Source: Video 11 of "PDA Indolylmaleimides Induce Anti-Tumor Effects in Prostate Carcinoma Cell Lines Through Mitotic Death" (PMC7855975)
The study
The authors compare two synthetic indolylmaleimides, PDA-66 and PDA-377, on two human prostate carcinoma cell lines (PC-3 and LNCaP) and one canine line (CT1258), with solvent (DMSO) controls.

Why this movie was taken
It is one of a set of live-cell movies covering the three lines, with 5 or 10 µM of either compound or DMSO alone. The file has no label for line or treatment, and its number does not match the supplementary list reliably. It is most likely PC-3 with PDA-66 (5 or 10 µM), but this is not confirmed. Cells were seeded in 96-well plates a day before treatment and kept at 37°C with 5% CO2. The image is a single greyscale panel of a culture well; no fluorescent marker or stain is described for this imaging. One image was taken every 15 min for 72 h (289 frames). The printed clock runs from 0 to 3 days; the scale bar is 250 µm.

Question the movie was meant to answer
How do the shape, number, division and survival of the cells change, if at all, over 72 h in this condition?

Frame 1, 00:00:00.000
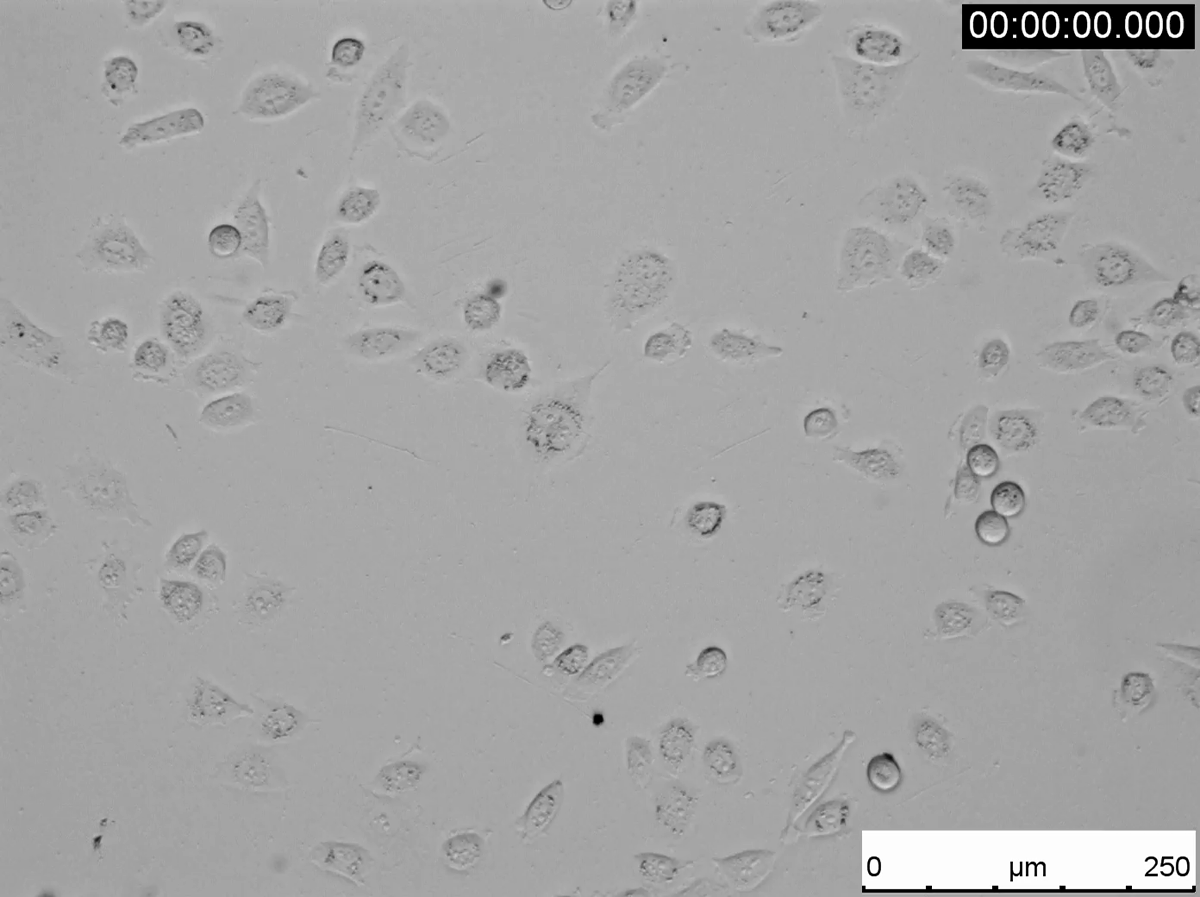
These are adherent carcinoma cells, most likely PC-3, growing on plastic at low density. Each cell grips the substrate through adhesions coupled to actin, while microtubules support its shape and vesicle traffic. To divide, such a cell normally rounds up, builds a microtubule spindle, splits, and its daughters flatten again. In dividing cultures the rounded stage usually lasts about an hour, so 15-min sampling should distinguish a normal division from a prolonged arrest. Indolylmaleimides include kinase inhibitors such as those of GSK-3, and PDA-66 has been reported to impair microtubule assembly. The experiment therefore tests whether cells still spread, complete division and survive, although this file's treatment is unconfirmed.

At the start, most of the roughly 90 cells are attached and separate or in small clusters, with ample room to proliferate. Their polygonal to spindle shapes, thin margins and occasional tapered processes show a working cytoskeleton. Dark granules around the nucleus are probably vesicles or lipid droplets, and a few unusually broad cells may be polyploid. A minority are smooth spheres, including a group of three; these could be mitotic, loosely attached or dying, and one unstained frame cannot decide. There is no widespread blebbing or fragmentation, so this is a largely viable baseline.

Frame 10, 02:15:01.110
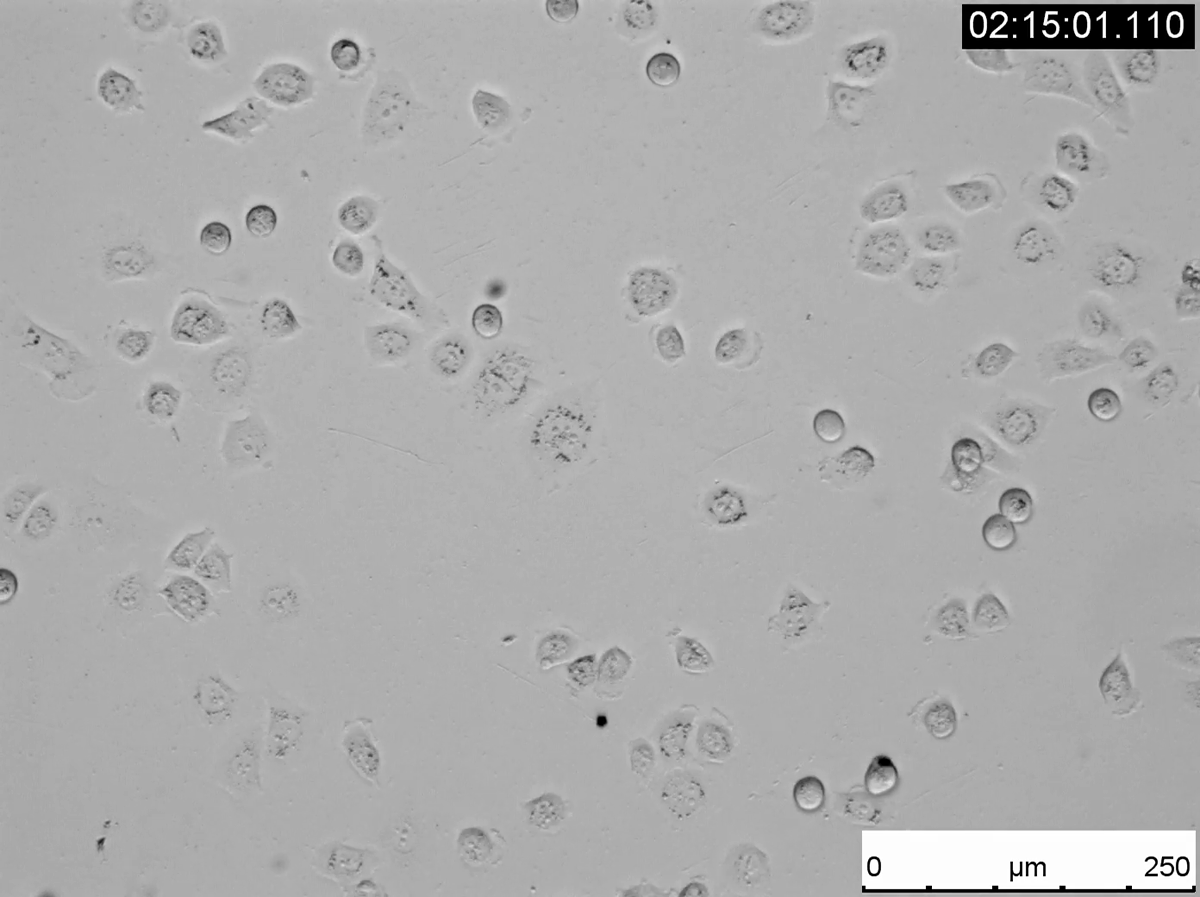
The culture is accumulating rounded cells: about seven spheres have become roughly a dozen or more, and I see no clear completed division. Several spread or tapered cells pull in their margins and become smooth spheres within about 30 min, including the spindle-shaped cell beside the dark-capped sphere. The left-hand pair of spheres is not a division either, because a flat neighbour rounded beside an existing sphere. This rate of rounding is plausible for ordinary mitotic entry, so the unusual feature is the lack of exit.

At least two of the original trio are still round and unsplit after 2 h 15 min, which makes a routine mitosis unlikely. Spindle-checkpoint arrest would fit, but these could also be poorly attached or dying cells.

Many attached cells have also become more compact, and some long tails have gone. Microtubule loss could cause this, probably by releasing GEF-H1 to activate RhoA and contractility. Shifting positions and ruffled margins show that actin-driven motility persists, without widespread blebbing.

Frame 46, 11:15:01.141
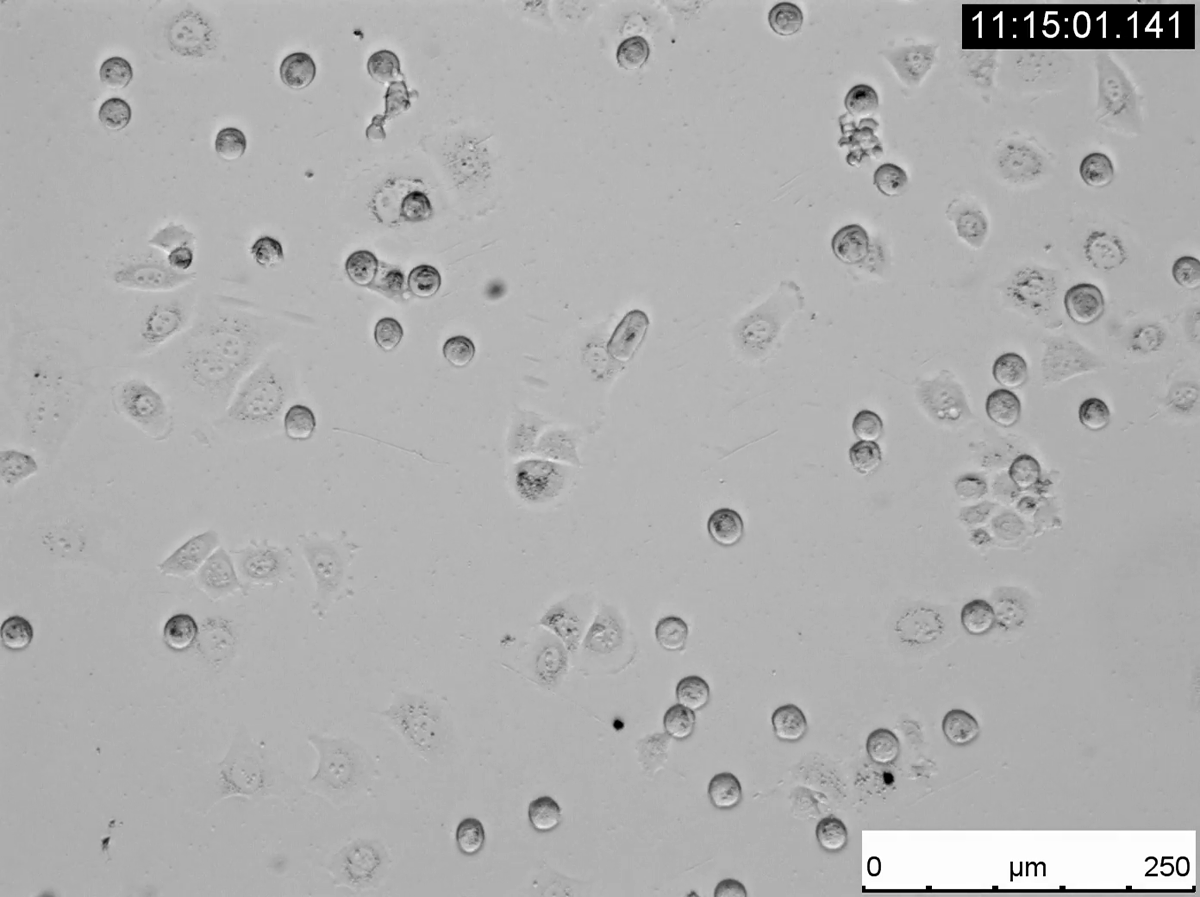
The culture is now behaving like one in which cells enter mitosis but cannot finish it. Rounded cells rise from about a dozen to just over 40, gradually, as expected if cells reach mitosis one by one. Many stay round for hours: the left-hand pair lasts at least 7.5 h, and one member is still round after 9 h. This favours spindle-checkpoint arrest, probably from defective spindle microtubules, over general detachment.

From about 06:00, some cells leave arrest abnormally. The dark-capped sphere, round since the start, lobes at 06:00 and gives way to several small flat pieces by 06:45. Around the original trio, a lobed cluster appears by 08:00, and by 11:15 rounded cells have given way to many small, unequal pieces, some spread. A giant, probably polyploid cell rounds by 03:45, blebs vigorously at 09:45, and is replaced by two flat bodies and a denser one by 11:15. Multipolar or chaotic cytokinesis after mitotic slippage would fit; grape-like lobes on other cells could also be apoptotic.

Many attached cells have re-spread, so the earlier compaction was at least partly transient and is weak evidence for microtubule loss.

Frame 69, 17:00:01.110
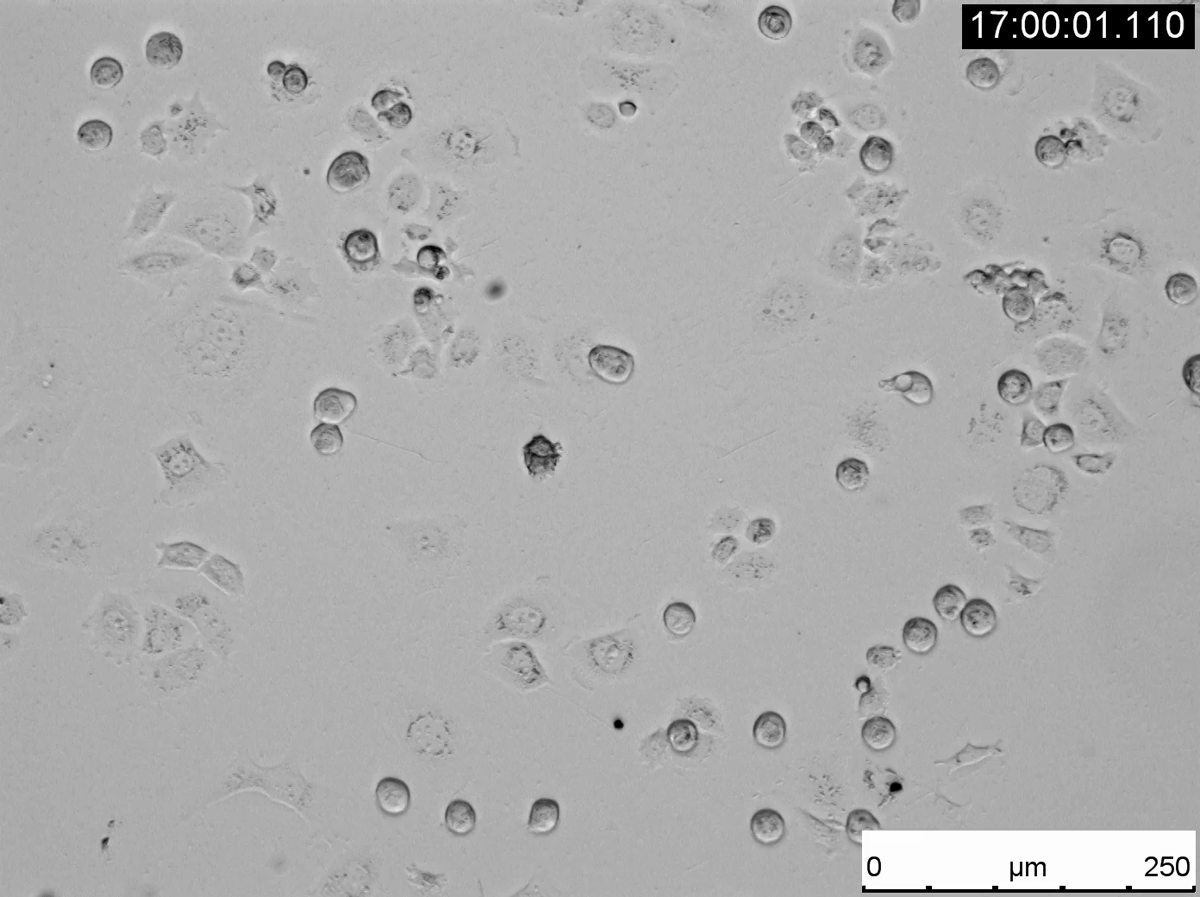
The arrested cells are now leaving mitosis in large numbers, and many survive the exit, at least for now. The sequence is consistent: hours as a smooth sphere, roughly an hour of violent blebbing and lobing, then re-spreading as several unequal bodies. The isolated central sphere is lobed by 14:15 and leaves four bodies by 17:00, two of them flattened. A large sphere on the right follows at 14:45. So the grape-like lobes I had considered apoptotic are, in these cells, chaotic cleavage.

Falling cyclin B–CDK1 activity probably frees RhoA and actomyosin to contract, while a defective or multipolar spindle fails to place a single furrow. The pieces probably carry unequal chromosome sets, and some may lack nuclei, so more bodies does not mean proliferation.

Rounded cells fall modestly, from just over 40 to about 34, so exits now outnumber new entries; several lower spheres remain unsplit throughout.

Survival of the exit can be temporary. The main product of the giant cell that blebbed at 09:45 spreads into a broad granular cell, stays flat for hours, then contracts at 16:30 into a dark, spiky body, probably dying about 7 h after its exit.

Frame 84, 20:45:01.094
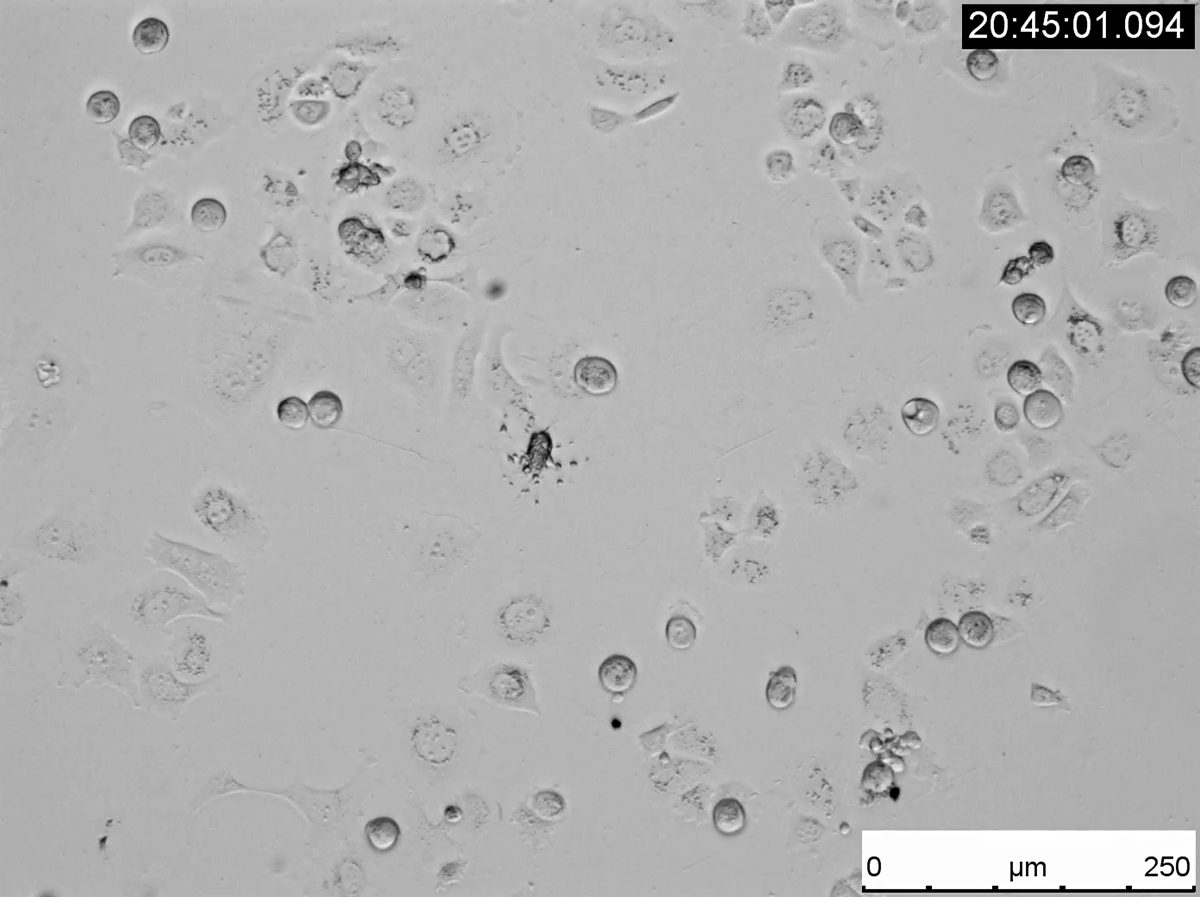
Exit from the prolonged rounded state now outpaces new entry, so spheres fall from about 36 to under 30 while flat, granular bodies accumulate. A sphere in the lower centre lobes into several parts by 19:00 and flattens within the hour. Another, higher up, breaks up at the same time but looks like a single flat body by 20:45; its incomplete furrows probably regressed, which would leave a polyploid or multinucleate cell. The fragment count is therefore an even poorer guide to proliferation.

Exit remains unsynchronised, as expected if each cell entered and slipped at its own time. A spread cell rounds as late as 19:30, the left-hand pair stays unsplit, and two lower-right spheres drift together without dividing. One upper-left cell stays lobed for over two hours without re-spreading, so recovery is not uniform.

The dark, spiky cell sheds debris by 18:15 and does not recover, strengthening the case for death, though not its mechanism.

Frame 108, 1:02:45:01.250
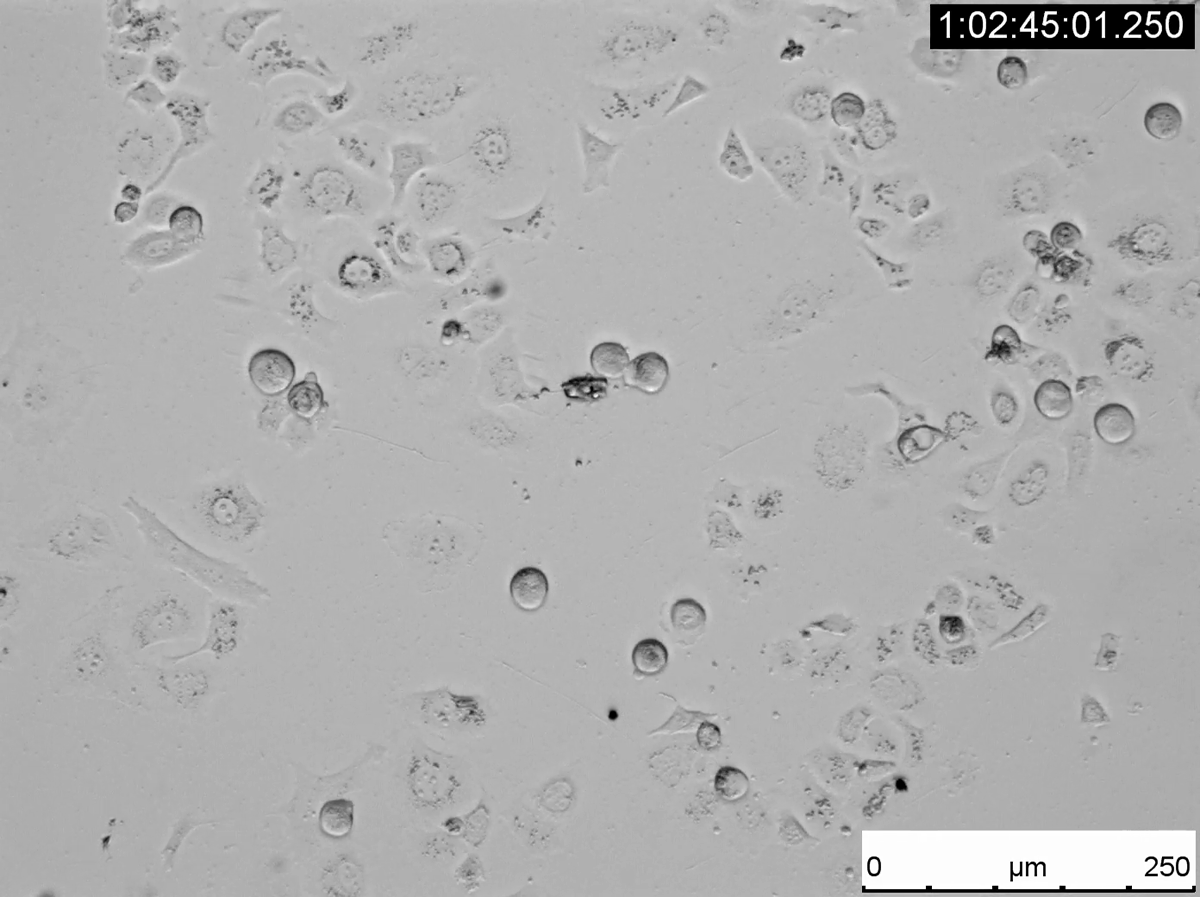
Slippage out of arrest is draining the rounded pool, from under 30 spheres to roughly 20, and most of the exiting cells I can follow survive. The lower-right pair exits one member at a time, the left lobing by 23:15 and the right by 00:45, and is largely replaced by small flat, granular bodies, with one denser piece. The lobed cell left of them breaks up by 22:45 and flattens within the next hour. The smaller member of the left-hand pair finally lobes at about 22:15.

Entry continues too: a flat cell in the lower centre is a smooth sphere by 00:15 and stays unsplit. A giant, probably polyploid cell rounds beside the left-hand pair after 00:45, so the "pair" there now is partly new. The central sphere also gains a similarly sized partner at 22:00; this is a thin flat neighbour that contracts beside the debris and rounds, not a daughter.

Roundness is not always mitosis: one lower-centre sphere flattens without lobing by 23:45, then rounds again by 01:45, far too soon for another cell cycle.

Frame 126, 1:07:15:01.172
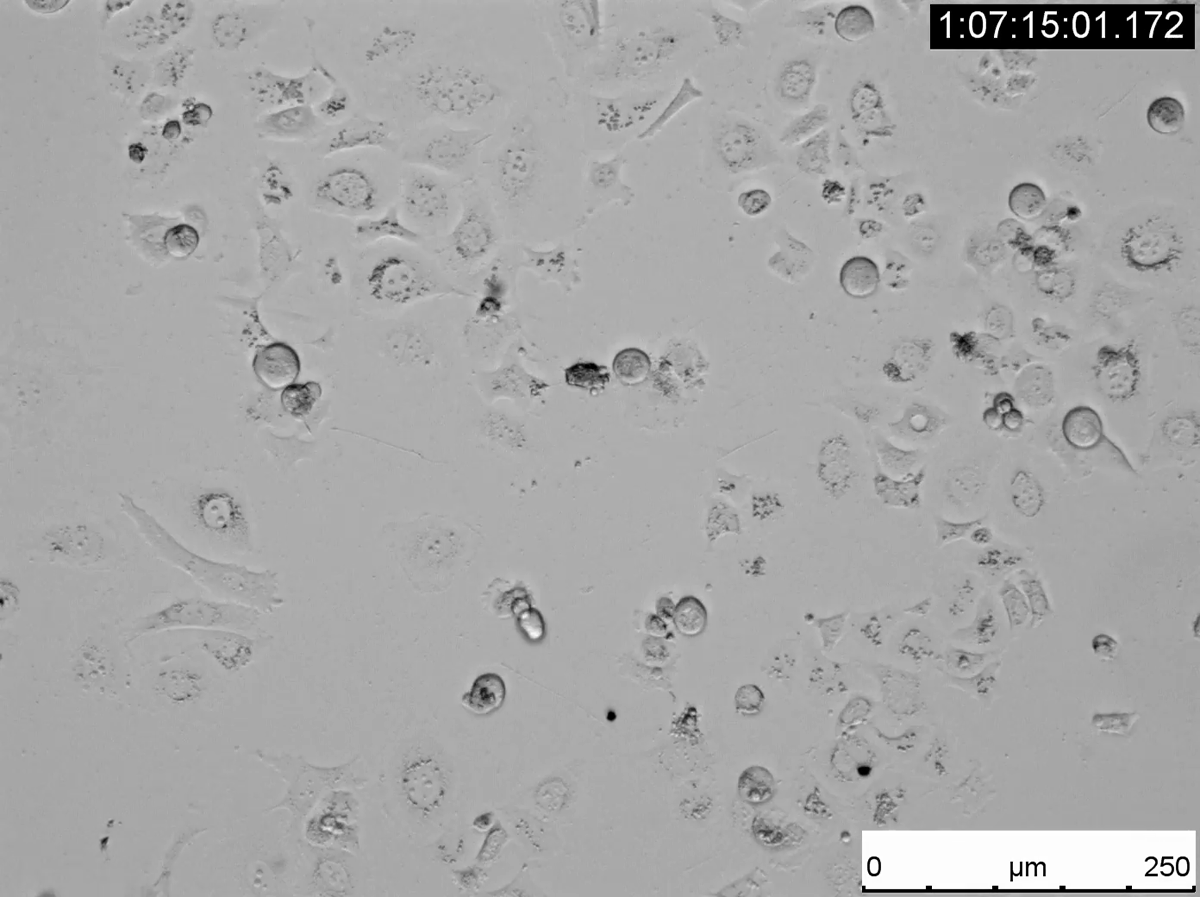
Slippage still exceeds entry, cutting the rounded pool from just under 20 spheres to about 13. The right member of the central pair lobes by 05:00 and becomes flat and granular within the hour, while its partner stays round. A sphere near the lower edge lobes by 05:45 and has flattened by 06:30. The left of the right-hand pair changes from smooth to a four-lobed cluster between 06:30 and 07:15. After hours of arrest, this fast switch fits sudden release of cortical contraction without one properly placed furrow.

Entry continues even after 31 h: a broad flat cell in the upper right-centre is a large sphere by 07:15, so some surviving large cells, perhaps already polyploid, probably still cycle.

Not every shape change is mitotic. A lower-centre sphere spreads by 04:15 and rounds again by 05:00. The left-hand pair's smaller member becomes dark and spiky from 03:30, then compact and lobed again, so its fate is uncertain. A dark, ragged right-hand cell does not recover and is probably dying.

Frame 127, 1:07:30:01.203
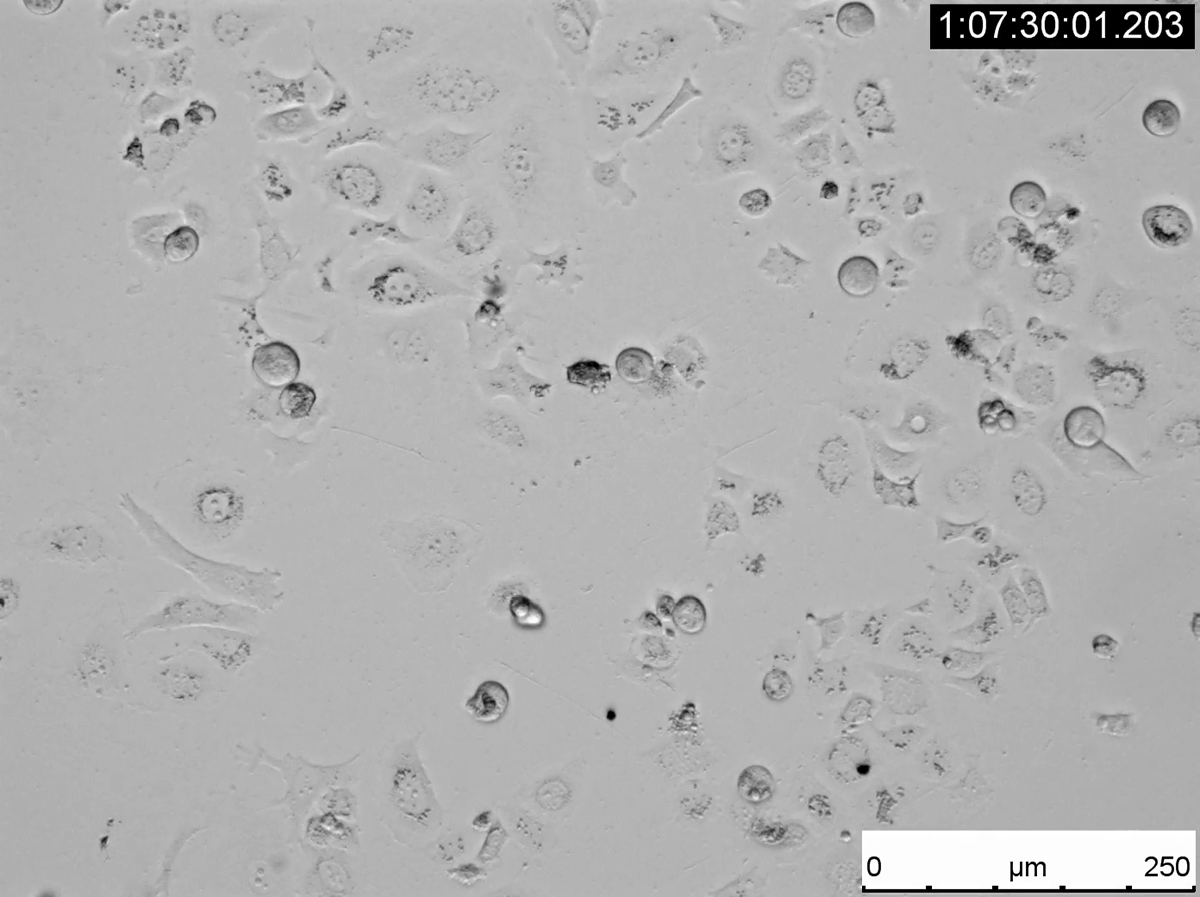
Cells are still entering the rounded state after 31 h. The broad, granular cell at the far right, which had a large nucleus with several visible nucleoli, has pulled in its thin margin within 15 min and become a compact, thick-edged oval. Its adhesions have probably been released while cortical actomyosin contracts, as at mitotic entry. Its dark granules remain clumped on one side, so the rounding may be incomplete, and contraction from stress is also possible.

The four-lobed cell nearby has not re-spread; its lobes are rearranged and packed more tightly, so its cortex is still contracting and its cleavage is unresolved. The large spheres around it, including the one lying over a tailed cell, stay smooth and unsplit, consistent with continuing arrest.

One small, ragged fragment in the upper right-centre condenses into a dense ball, probably dying. The dark, ragged right-hand cell still shows no recovery. I see no normal two-way division.

